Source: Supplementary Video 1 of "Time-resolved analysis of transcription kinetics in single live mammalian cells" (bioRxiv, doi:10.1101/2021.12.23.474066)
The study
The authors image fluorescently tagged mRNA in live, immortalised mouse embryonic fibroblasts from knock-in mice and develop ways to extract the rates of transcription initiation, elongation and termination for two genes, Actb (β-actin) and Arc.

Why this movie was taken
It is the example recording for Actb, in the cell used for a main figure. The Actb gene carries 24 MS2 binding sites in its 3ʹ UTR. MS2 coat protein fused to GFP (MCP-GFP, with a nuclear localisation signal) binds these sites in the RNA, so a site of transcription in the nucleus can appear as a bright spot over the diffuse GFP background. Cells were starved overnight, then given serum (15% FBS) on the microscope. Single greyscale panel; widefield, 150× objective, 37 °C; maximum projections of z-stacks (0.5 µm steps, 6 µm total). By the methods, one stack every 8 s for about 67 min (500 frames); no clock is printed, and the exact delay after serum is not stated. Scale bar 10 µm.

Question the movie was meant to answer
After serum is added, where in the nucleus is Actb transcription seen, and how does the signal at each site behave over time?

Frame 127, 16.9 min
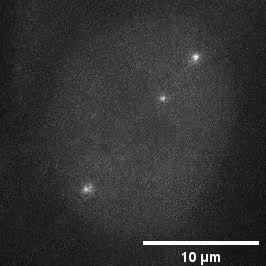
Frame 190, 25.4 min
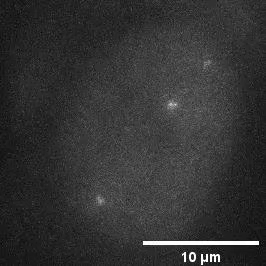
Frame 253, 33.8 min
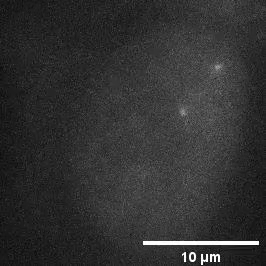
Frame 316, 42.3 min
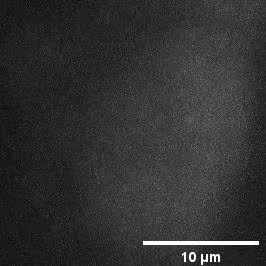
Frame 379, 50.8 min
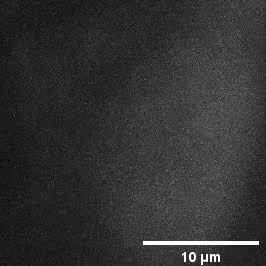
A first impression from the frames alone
The two remaining active Actb loci move apart by about 1 µm as both wind down. My notes called the spacings nearly constant, but the sheets show this fails late. Upper-right to interior spacing, estimated by eye against the scale bar, is about 4.5-4.9 µm from 1.9 to 30.6 min, about 4.9 at 33.8, 5.1 at 34.4, 5.5 at 36.3 and 5.7 at 38.3; the very faint 40.1 min signals fit about 5.6. The upper-right site moves toward the nuclear edge while the interior site moves the other way along the nucleus. Until it goes dark, the lower-left site keeps about 15 µm to the upper-right and 10 µm to the interior, so there was no earlier general stretch. The nucleus looks narrower over this time, so simple shrinkage would reduce the spacing. Inference: local chromatin rearrangement, an upper-right allele drawn toward the periphery as its activity falls, or nuclear rotation or deformation changing the projected distance.

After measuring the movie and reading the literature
Two active gene copies drift apart in nucleus
In one mouse fibroblast, two glowing copies of the beta-actin gene drift about 1.1 micrometres further apart over about 13 minutes as their signals fade, a real change that known wandering of gene copies in a slowly deforming nucleus could produce, although its cause could not be tested.

This is one event in one cell, and its cause cannot be tested from a maximum projection: there is no height, lamina or chromatin marker, and no second Actb cell.

What is seen is solid. The nucleus carries three visible Actb transcription sites nearly in a line. The upper-right and interior sites lie 4.7 µm apart around frame 205 and 5.8 µm at 300-309, with frame-to-frame scatter of 0.07 µm, and the change is visible directly. Averaged frames carry it to about 6.1 µm by frame 340.

The first reader's account needs correction. The nucleus was already lengthening: the outer two sites went from 14.45 to 15.1 µm apart before frame 240, and interior to lower-left from 9.7 to 10.4. The outline narrowed by about a quarter over the movie, although it is clipped and joined to a neighbour.

The lower-left site seems to leave a faint trace until its bright return. The traced path beats 25 of 25 displaced controls, and tracks from odd and even frames agree within 0.12 µm, though the even half alone is beaten by one control. On that track, between frames 206 and 338 the outer sites separate by 0.7 µm (5%) while the interior site moves 0.7 µm towards the lower-left one. So about half of the separation is general lengthening and half is local slip of the interior copy, not a special pull on the upper-right copy.

Is it linked to fading transcription? Late distance and brightness run strongly opposite (r about -0.8), but both are trends. Earlier, when the upper-right site dimmed from 52 to 15 units, the spacing shrank. One coincidence against one contrary case decides nothing.

Is it unusually large? Evidence points both ways. Published relative diffusion of TFF1 alleles predicts about 0.6 µm standard deviation along one line in 13 minutes by my arithmetic, making 1.1 µm about 1.8 of these. But 0 of 8 other pairs measured here (6 Arc, 2 Actb) moved as far within 14 minutes; the largest was 0.87 µm. The event is at the large end, and bulk stretch alone does not explain it. Uneven internal motion in deforming fibroblast nuclei is published.

The paper's shown images and plots of this experiment (Figs. 1, 2, 3) and its passages on tracking concern brightness and rates; I found no distances. Best reading, about 70%: ordinary allele wandering plus nuclear deformation. Movement of one site in depth remains open. It is a caution against assuming fixed spacing, not a new phenomenon.

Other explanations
(a) Separation linked to transcription winding down, about 10%. FOR: at frames 236-305 distance anticorrelates with brightness (r = -0.86 UR, -0.81 IN), and over frames 85-309 with IN (r = -0.81). AGAINST: 1 earlier dimming of UR (52 to 15, frames 85-175) went with the spacing SHRINKING from 4.86 to 4.49 µm, and UR correlates positively at 176-235 (r = +0.58). Trends in one cell cannot settle it.
(b) UR drawn to the periphery, about 5%. FOR: distance to the segmented outline falls 2.5 to 2.0 µm (frames 201-306). AGAINST: it was 2.2-2.5 in the earlier, wider nucleus; LL nears the outline too, 2.07 to 1.43 (156-246); UR-LL gains only 5%.
(c) Tilt or z motion changing the projection, about 12%. Rigid tilt from 4.69 to 5.79 µm needs at least 3.4 µm of initial height difference and about 36 degrees, swinging LL by about 6 µm, the full stack depth (geometry, inference), so it is unlikely. Movement of one site in depth is NOT excluded.
(d) Mis-tracking or display artefact, about 3%. AGAINST: visible in raw frames; scatter 0.07 µm.

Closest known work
Nearest: PMC9984193 (opened). Live TFF1 alleles seen by nascent RNA; motion of one allele relative to another is linear in time to 3000 s, D = 0.25e-3 µm²/s. Same: inter-allele motion of bursting genes over tens of minutes. Differs: other gene and cells, ensemble, no deforming nucleus. Left as new: one Actb example in a lengthening nucleus.
PMC10936625 (opened): migrating NIH 3T3 nuclei change shape with heterogeneous chromatin displacement beyond bulk deformation over steps of about 30 min. Differs: DNA texture, not gene copies.
PMC12393356 (opened): ERα-target loci more mobile in the non-burst phase after stimulation; relevant to rival (a), but measures mobility, not separation.
PMC2847717 (opened): chromosomes relocate within 15 min of serum REMOVAL, fixed-cell FISH; opposite stimulus.
PMC10022681 (opened): locus dynamics on single chromosomes; the passages read do not bear on this.

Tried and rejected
Affine registration of nuclear texture for local strain gave +3-5% by frame 305 but recovered only about 65% of the spots' own translation, and the image has stationary dark marks; treated as biased. Line-profile edge finding beside the spots locked onto the spot halo and failed. Late IN track after about frame 370 rejected: score 3.84 against a control of 3.81. UR after frame 314 scored 5.36 against a highest control of 4.91, a control path that may include the IN spot. The earlier statement that the Arc movie shows changes of the same size was too strong: over equal time 0 of 6 pairs do.

